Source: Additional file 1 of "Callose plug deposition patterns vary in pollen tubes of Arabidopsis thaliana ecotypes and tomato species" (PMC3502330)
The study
The authors germinate pollen of Arabidopsis thaliana ecotypes and tomato species in vitro, stain callose (a β-1,3-glucan of the tube wall and of the plugs laid down across the tube) with decolorized aniline blue, and measure plug positions and tube lengths.

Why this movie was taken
It belongs to the part on where sperm cells lie relative to callose plugs. It appears to use the C24 ecotype carrying pDUO1::NLS-mRFP, which marks sperm cell nuclei; the file's caption does not name the line. One pollen tube with a forming callose plug is shown in a single panel. Aniline blue signal and mRFP overlap in the imaging channel, so callose and sperm nuclei both appear red and are not separated by colour. Images were taken with a 40× objective on a widefield microscope immediately after adding the stain, without the usual transfer to 4°C that stops growth. 12 frames; frame interval and scale are not given. In the related still figure the grain is to the left; this is not labelled here.

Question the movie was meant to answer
Where are the sperm relative to the callose plug over time, and does their position change?

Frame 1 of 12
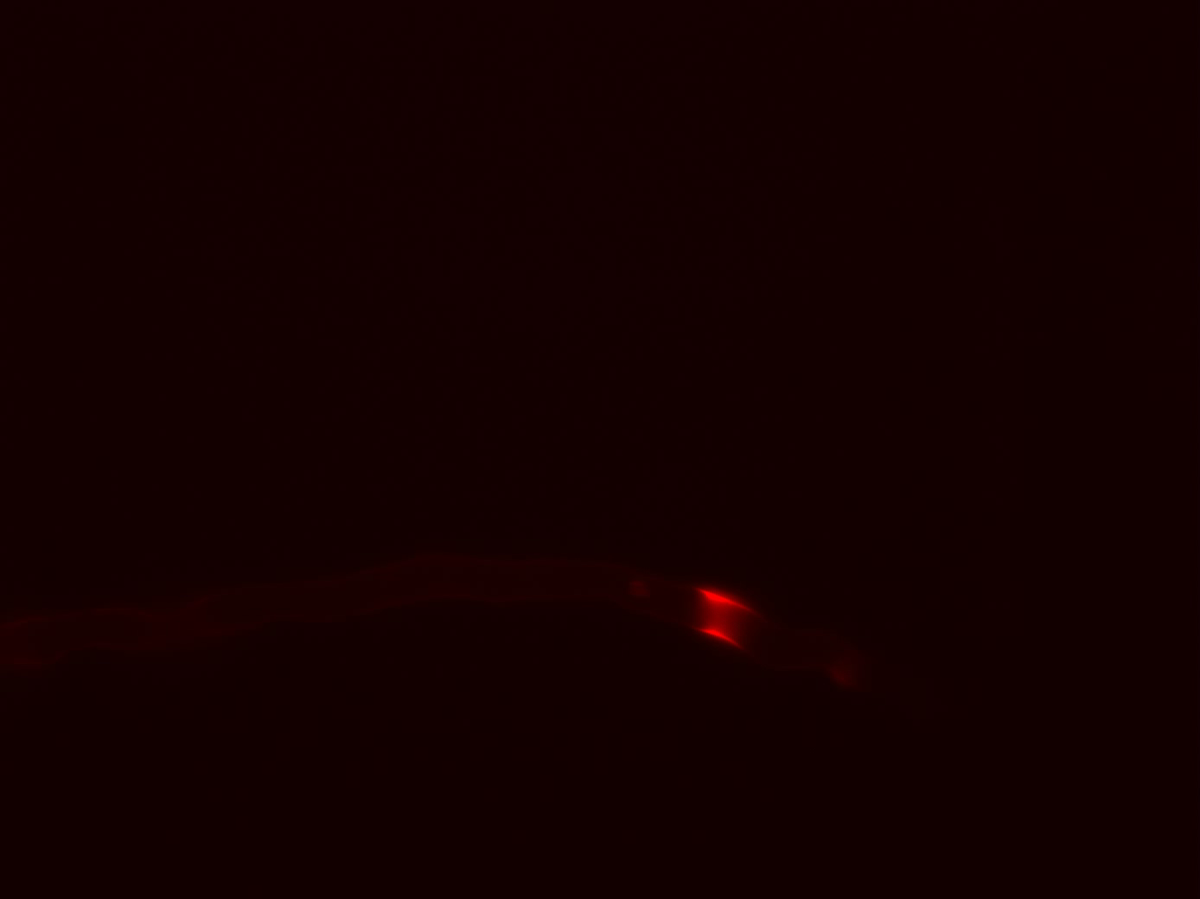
This pollen tube is a single tip-growing vegetative cell carrying two sperm cells as passengers. In growing tubes generally, the cytoplasm, vegetative nucleus and sperm move forward with the tip while the older tube becomes vacuolated. Membrane-bound callose synthase builds plugs inward from the lateral wall, and these seal the old region off from the living front. Sperm would therefore be expected on the tip side, and the movie tests whether that holds while a plug is still forming.

Here the plug is partly built: callose is thickest as two inward-bulging wedges on opposite flanks, the optical section of a collar. The weaker signal between them probably comes from the collar's upper and lower faces out of focus, so an open pore could remain, though a thin septum can't be excluded. The lateral walls elsewhere stain only faintly, so deposition is strongly local.

A small body lies inside the tube a little over one tube width from the collar, probably sperm chromatin marked by mRFP. It has two touching lobes about a quarter of a tube width apart, so it may be one lobed nucleus or both sperm nuclei travelling as a pair. If the grain lies as in the related still, it is behind the plug. A second compact signal on the other side, near the tip, could be callose or, if the body is a single nucleus, the other sperm; shared signal leaves both identities provisional.

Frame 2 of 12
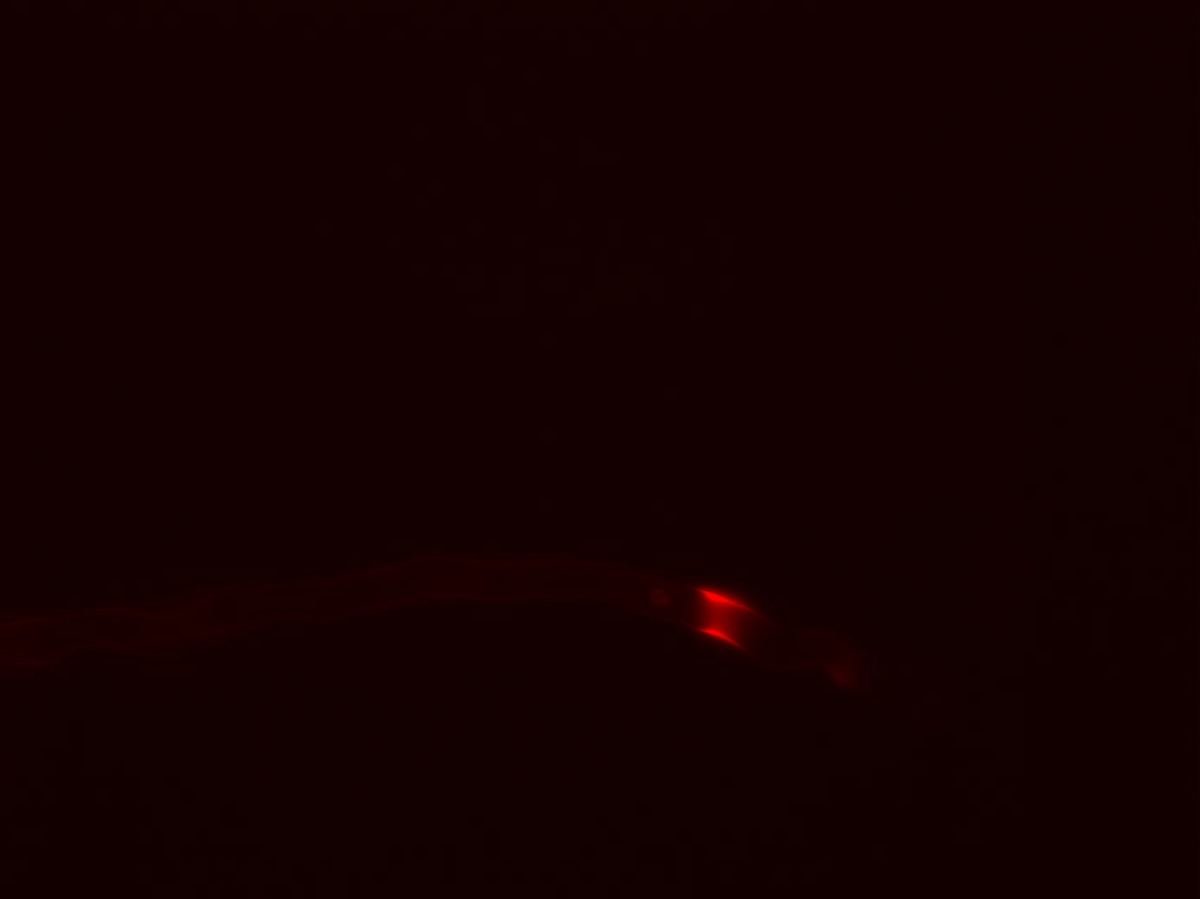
The body behind the collar is being carried through the cytoplasm toward the plug: it has advanced by a little more than half a tube width and closed about two-fifths of its gap, while the collar and nearby walls stayed in place. This independent movement rules out a fixed callose deposit in the wall and strengthens the case for sperm chromatin, although a moving stained organelle isn't excluded. Its two lobes move together, as one nucleus or a tightly linked pair would.

In other pollen tubes, actomyosin drives cytoplasmic streaming, and the sperm travel linked to the vegetative nucleus as the male germ unit, inside a cage of microtubules (PMC7921805). Pulling through that link, motors acting on the sperm themselves, or drag from streaming could be at work here; one step can't separate them, or show that the movement will continue.

The callose wedges look unchanged, so deposition is slow compared with this transport. The faint apical outline reaches about as far as before, so tip growth is not detected over this interval.

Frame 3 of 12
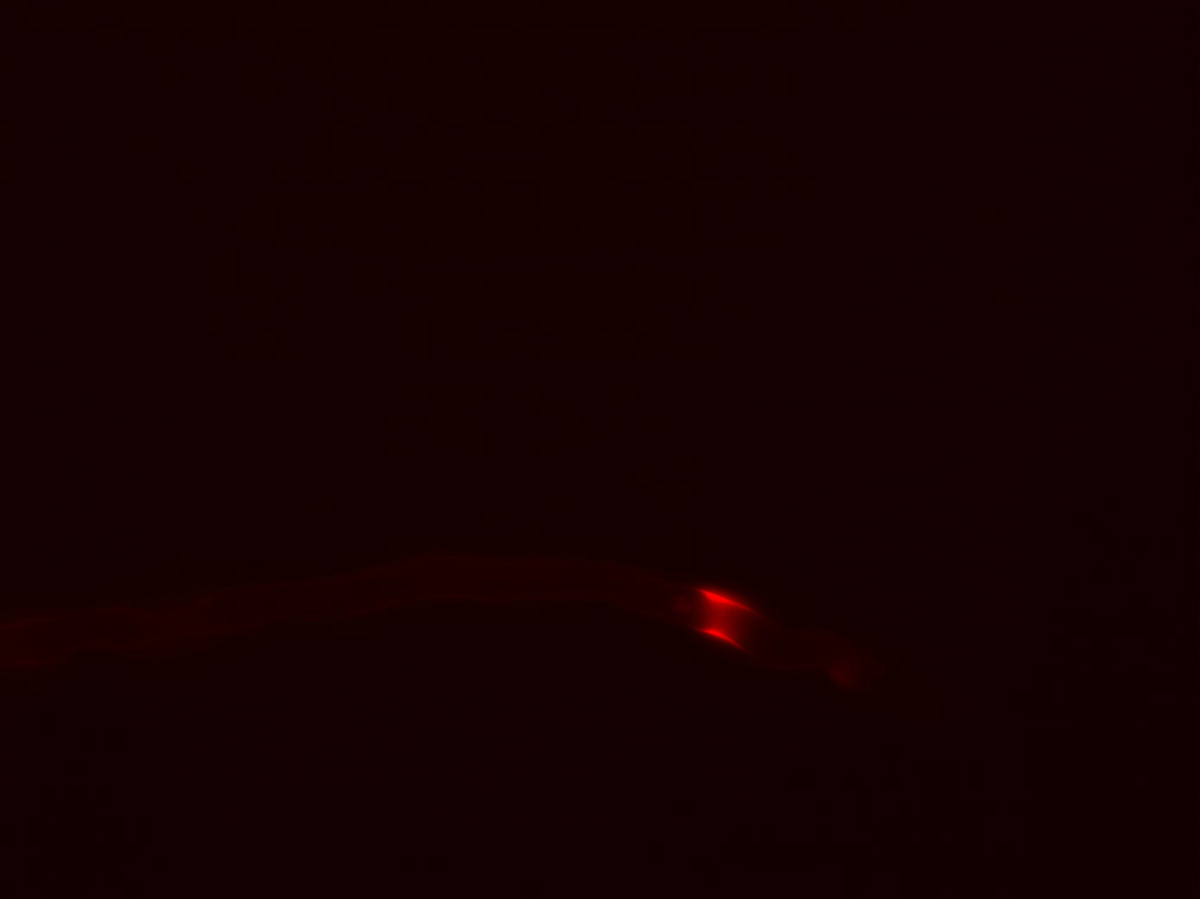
The tube keeps moving the putative sperm nucleus tipward: it covers about six-tenths of a tube width again and now lies almost against the grain-side face of the collar. Two successive steps of nearly equal size in the same direction favour sustained directed transport over random jostling, and suggest that the forming plug has not yet slowed its cargo. The body keeps its two lobes and its brightness, so it stays near the focal plane and is not visibly deformed on reaching the plug.

Neither callose wedge has visibly thickened, so passage would depend on the existing opening. In the optical section that opening is about six-tenths of a tube width, wider than the body, but the body has not entered the collar and the space above and below this plane is not seen.

Ahead of the plug, the faint apical outline shows no measurable advance. The compact subapical signal stays in place while the body behind the plug moves, so the two are not being carried together; a wall callose deposit or a separate, stationary sperm nucleus both remain possible.

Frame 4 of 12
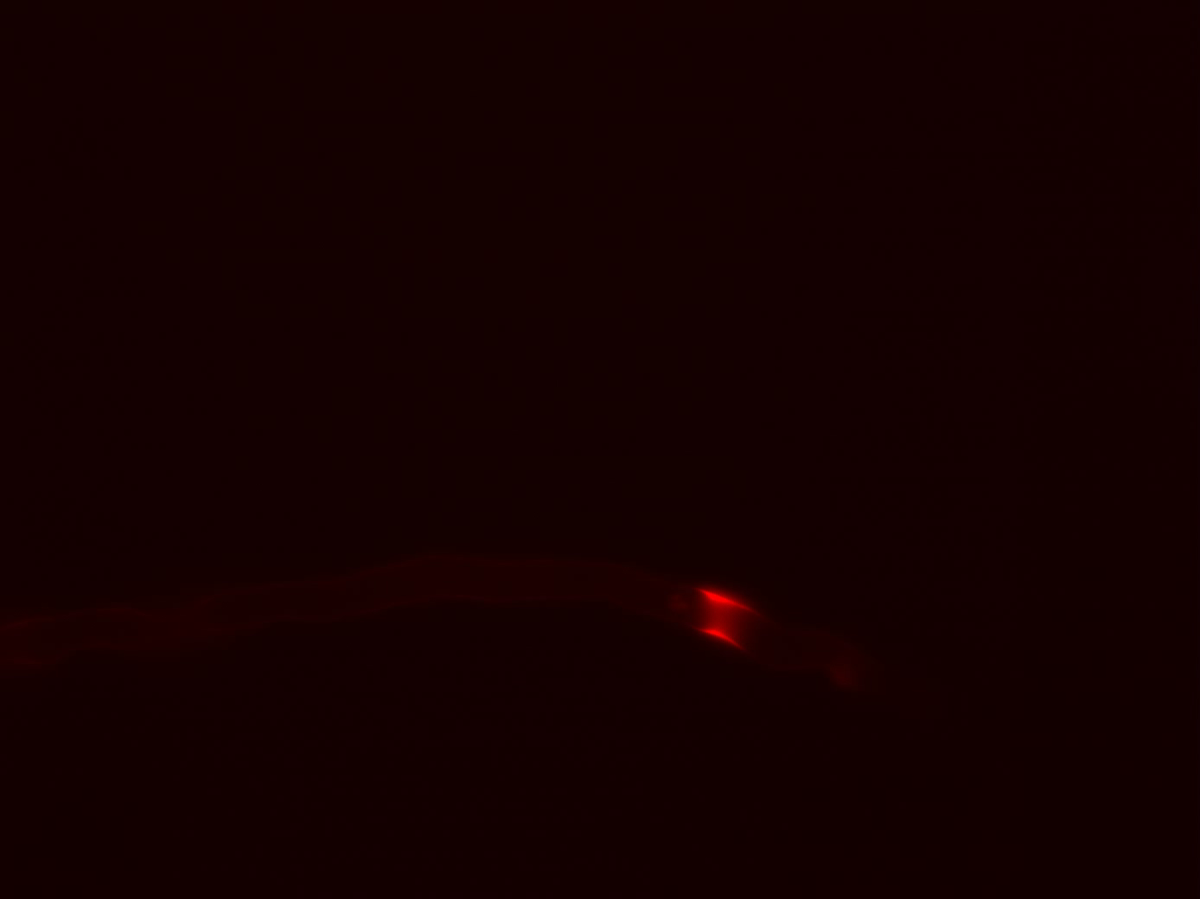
The putative sperm nucleus has stopped advancing and reversed: it slips back from the grain-side face of the collar by about a seventh of a tube width. The step is small, but both lobes shift together while the tube walls stay fixed. This ends the run of two forward steps, so sustained transport past the plug can no longer be assumed, and the return is about four times slower per interval than the approach.

The collar may have obstructed the body, either directly or by narrowing the cytoplasmic channel and its cytoskeletal tracks. A reversal independent of the plug is equally possible: in growing Arabidopsis tubes without any obstacle reported, sperm alternate forward runs, pauses and backward runs (PMC7921805). One interval can't separate these.

The callose wedges keep their shape and spacing, so no new narrowing is visible to explain the stall. Ahead of the plug, the subapical signal is more diffuse but holds its place, and the apex shows no clear advance.

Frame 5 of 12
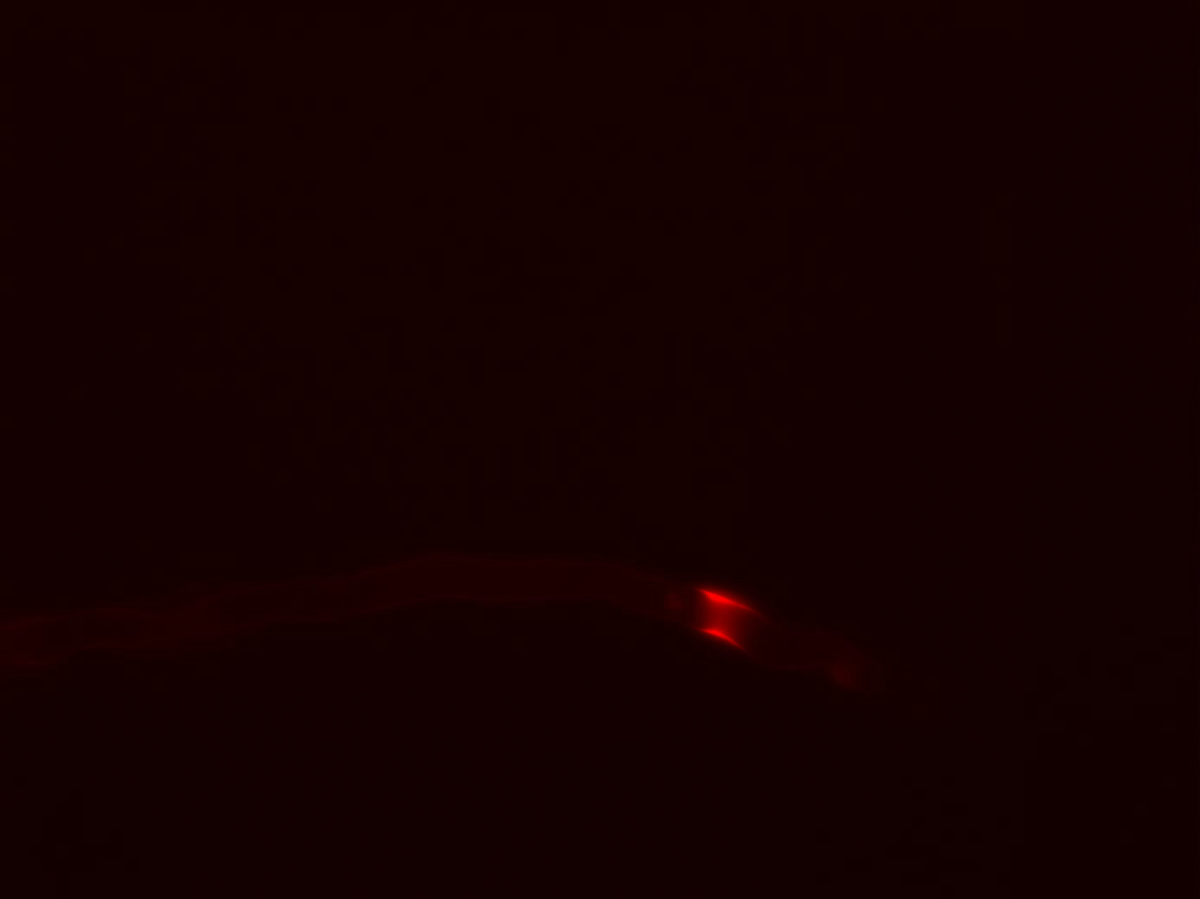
The putative sperm nucleus is drifting slowly back toward the grain, having slipped about another tenth of a tube width from the collar while the callose wedges stayed in place. A second backward step of similar size makes this a run rather than a rebound from the plug. Movement is still much slower than during the approach.

A body pulled steadily against a narrow pore should stay pressed to it, so the widening gap weakens the idea of a simple jam. The forward pull has probably relaxed or been outweighed, perhaps by rearward streaming along actin, by slack in the male germ unit, or by motors pulling the other way on the sperm's own microtubule cage, as proposed for Arabidopsis (PMC7921805). The collar could still contribute by deflecting flow.

Callose deposition shows no clear progress, so new narrowing still can't explain the retreat. The subapical signal and apex also hold their positions, leaving tip growth unresolved over this interval.

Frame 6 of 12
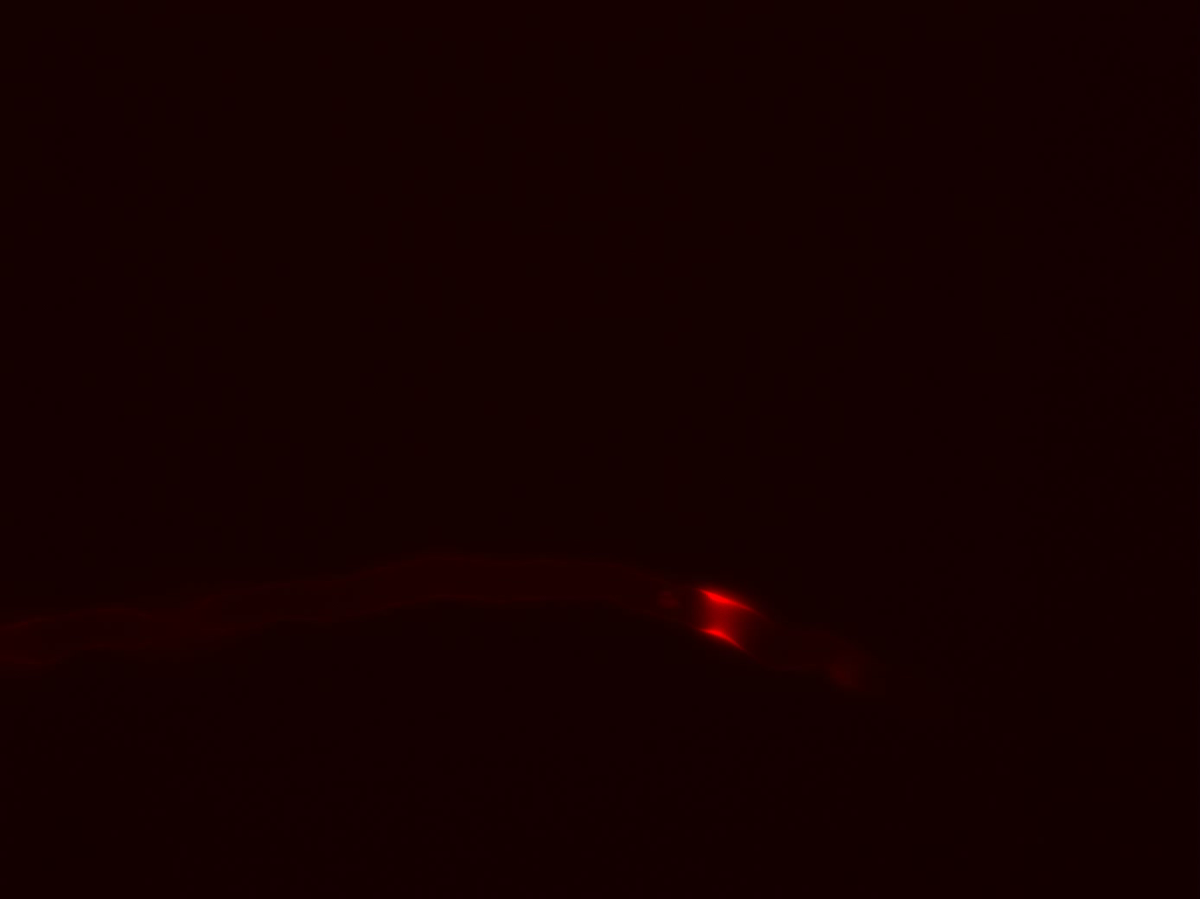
The putative sperm nucleus keeps backing away from the plug: it slips toward the grain by roughly another seventh of a tube width, a third consecutive step in the same direction and of similar size. This is a steady retrograde drift, still about four times slower per interval than the approach. It has so far given back about a third of the ground gained, and it stays on the grain side.

The two lobes keep their spacing and brightness, so the body is neither bleaching nor being stretched as it moves. A slow, steady retreat would fit rearward actin-based streaming, or a pull through the male germ unit if the vegetative nucleus lies behind, but neither is visible here.

Both callose wedges keep their shape and spacing, so the collar is not visibly growing and pushing the body back. The subapical signal holds its place, and the faint apex shows no advance.

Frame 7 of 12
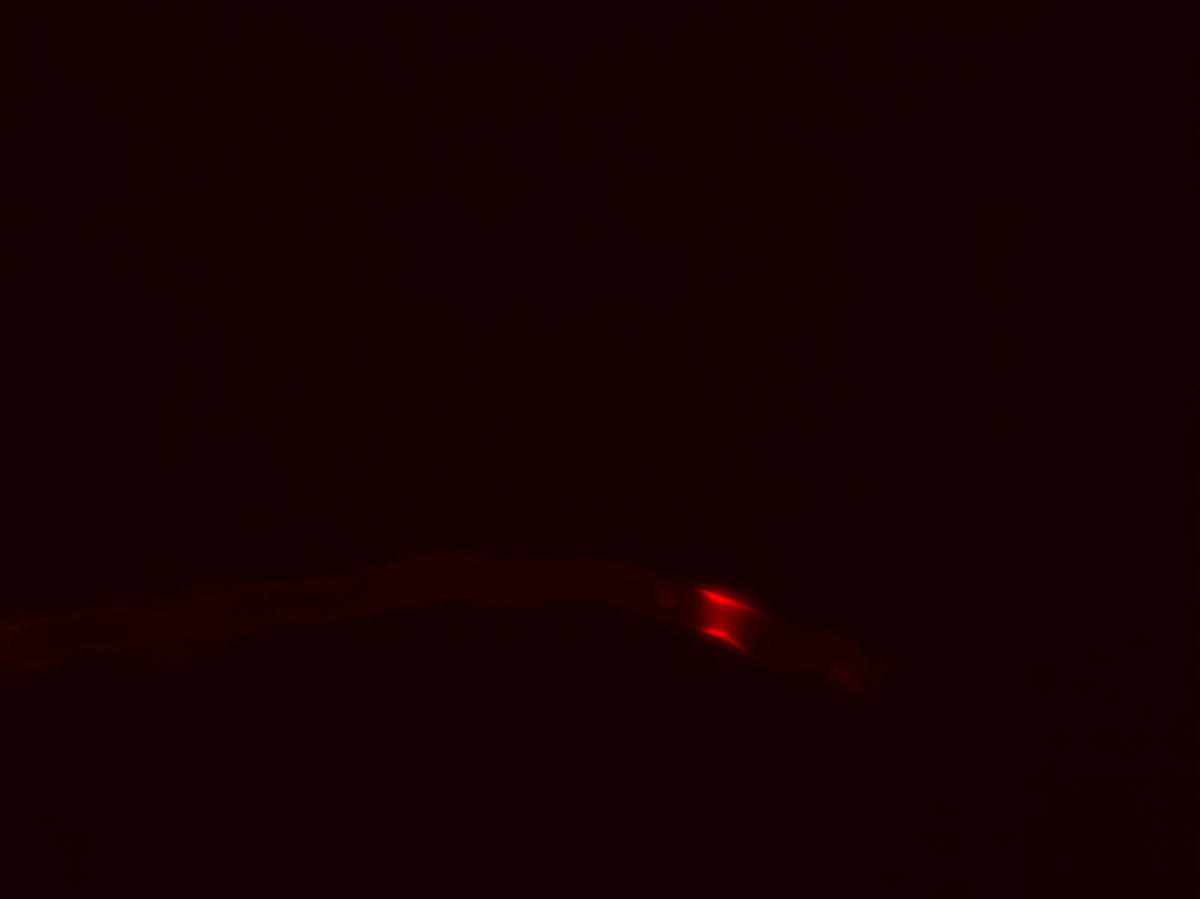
The putative sperm nucleus is still edging back toward the grain, but more slowly: it moves by less than a tenth of a tube width, about half its previous step. The step is small but still larger than any shift of the tube walls, and it continues the earlier drift. The rearward force may be weakening or nearly balanced by a forward one, though one short step does not establish a trend. The body's total signal is unchanged, so mRFP loss is not a factor; its lobes are less sharply separated, which could be a slight turn.

The callose collar keeps its wedges and spacing, so the body's changing speed still has no visible counterpart in plug growth.

Beyond the plug, the faint apical outline and the subapical signal both stay where they were. Nothing here shows that the vegetative cell is extending its tip, although so dim and blurred an edge could hide slow growth.

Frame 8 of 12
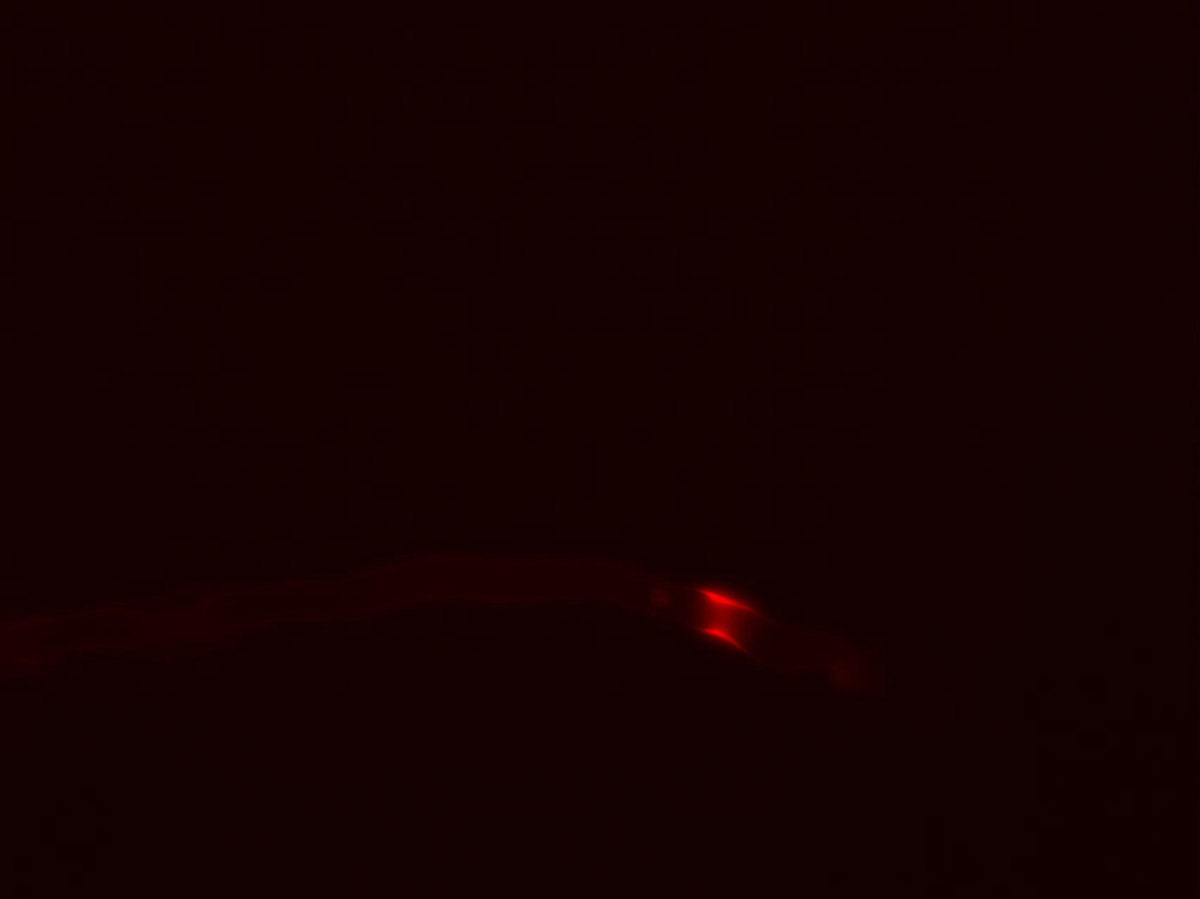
The putative sperm nucleus keeps retreating toward the grain, by roughly a seventh of a tube width, while the callose collar stays put. The drift has therefore not died out, and my suggestion that the rearward force was weakening now looks premature: the smaller previous step was a brief fluctuation. The body has now given back about half the ground it gained on its approach.

Its two lobes are distinct again at an unchanged overall brightness, so any turn was brief. Sustained slow rearward movement fits weak streaming, opposed motors or a pull through the male germ unit better than random jostling, but neither the cytoskeleton nor the vegetative nucleus is visible.

The collar's wedges and the gap between them look unchanged, so plug growth is still not visibly driving the retreat. The subapical signal holds its place and the apex shows no clear advance, leaving tip growth unconfirmed.

